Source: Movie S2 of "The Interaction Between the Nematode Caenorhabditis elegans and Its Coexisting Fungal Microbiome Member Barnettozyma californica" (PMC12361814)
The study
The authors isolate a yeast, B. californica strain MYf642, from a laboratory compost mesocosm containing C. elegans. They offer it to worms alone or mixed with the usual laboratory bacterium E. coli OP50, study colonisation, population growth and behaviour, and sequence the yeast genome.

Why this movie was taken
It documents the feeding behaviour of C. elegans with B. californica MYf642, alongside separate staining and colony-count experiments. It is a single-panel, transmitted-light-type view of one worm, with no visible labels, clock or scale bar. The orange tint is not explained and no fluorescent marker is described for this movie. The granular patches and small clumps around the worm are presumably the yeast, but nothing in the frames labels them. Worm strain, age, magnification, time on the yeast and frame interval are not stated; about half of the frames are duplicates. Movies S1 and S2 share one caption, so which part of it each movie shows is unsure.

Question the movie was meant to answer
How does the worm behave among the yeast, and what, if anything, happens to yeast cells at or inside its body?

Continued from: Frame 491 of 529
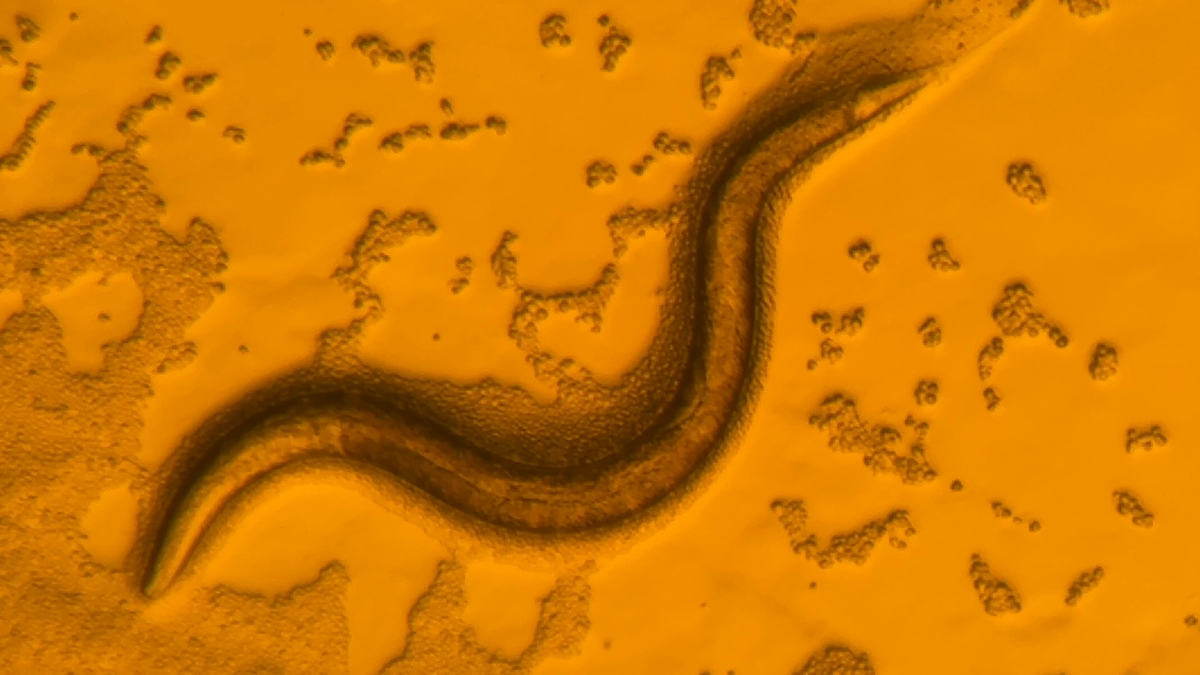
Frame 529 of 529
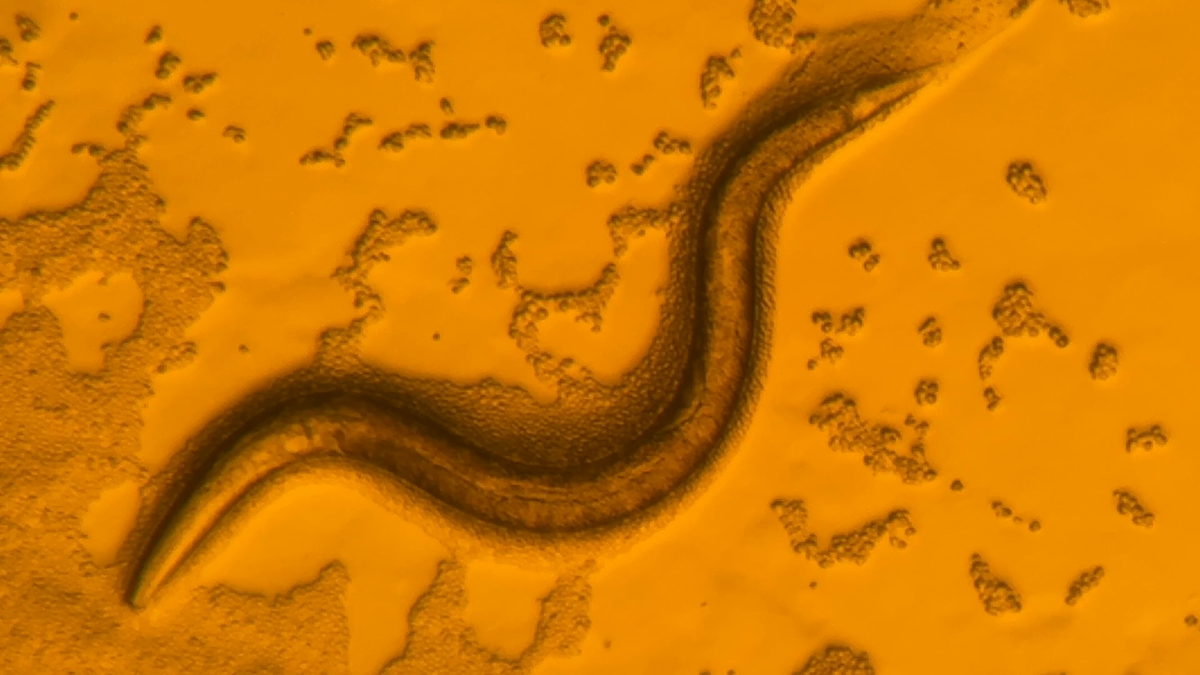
The worm returns to local probing and ends the movie still parked on the presumed yeast and still pumping. Its nose swings quickly outward into the lawn, curls back more gradually, reaches out again in steps and finishes with a slight curl at the tip, further out than it began. The head muscles are probably alternating again between opposite sides. The midbody holds its place, so straightening of the head explains the added reach better than crawling, and no new strong posterior contraction appears.

The grinder keeps rocking about every 5.5 frames. Over the whole movie it beats some 95 times with hardly a change in interval.

Overall, the movie shows a worm that stays among the cells, pumps continuously, repeatedly samples the lawn with its nose, and once shortens its rear, drives granules forward through its gut, lets them run back, draws in its head and briefly shortens its rear again, as in a defecation motor program. It does not show a yeast cell being swallowed, crushed or expelled. The lawn is not visibly grazed, so ingestion of this yeast must be judged from the staining and colony counts.

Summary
A worm on food keeps its trunk still while finer-controlled head muscles move the mouth among cells and the pharynx pumps. Here the terminal bulb beats from the first frame to the last, once every 5.6 frames, about 95 times. The nose probes in frames 1-89, the head bends deeply by 131 and releases by 197. From about 204 the rear shortens by some 6% of body length while the midbody stays put, and granules in the posterior gut stream headward. They stop near 247, run back tailward from about 262 to 290, and the rear relengthens from about 279 to 325. The head and pharynx are then pulled tailward (321-350), and the rear shortens briefly again (328-340) and recovers.

That order matches the defecation motor program: posterior contraction, then anterior and enteric-muscle contraction together. Expulsion is never visible, and the rear ends about 2% of body length short of its starting position. Probing, slow re-lengthening of the head, and one more deep bend and release (463-491) fill the rest.

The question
Partly. The worm stays in contact with the presumed yeast, moves its nose repeatedly through the lawn edge and pumps without a clear pause, so it is making feeding movements throughout. It also makes one defecation-like sequence (204-350).

What happens to yeast cells is not answered. No cell is visibly swallowed, crushed or expelled. The posterior gut does contain mobile granules, which twitch with each pump and stream during the posterior contraction, but they cannot be identified. The bare patch beside the head is not good evidence of eating: a pale spot is there at frame 1, it is exposed at 131-151, covered as the head and its film swing out, and exposed again from about 333. Movie S1 appears to show the same lawn, mirrored, with this patch already open, so it was probably filmed afterwards.

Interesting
1. The pump supplies a clock the movie lacks. At the usual rate near 4 Hz (PMC4791602), 5.6 frames per beat implies roughly 22-25 frames per second, or 4.5-5.4 Hz if playback is 25-30. The first and second rear shortenings then reach their peaks about four seconds apart, close to the 4.5 seconds reported between posterior and anterior contractions (PMC4657007). Confidence is high for pumping and the posterior contraction, fairly high for the anterior step, and moderate for the enteric step without visible expulsion. Timed recordings with intestinal calcium imaging, plus *aex-2* or *pbo-4* mutants, would test it.

2. The streaming gut contents could be yeast, yeast fragments, or bacteria and debris. Their flow shows that the lumen is open and filled, but not with what. Fluorescent yeast filmed through one defecation cycle would show whether whole cells pass the grinder.

3. The worm alternates quick nose probing with slow, deep head bends without leaving and without changing its pump rate. This could be ordinary dwelling, or a response to large, clumped or sticky cells. A yeast-specific cause is a guess. Scoring head movement, pumping and speed on yeast, OP50 and inert beads of yeast size would test it.

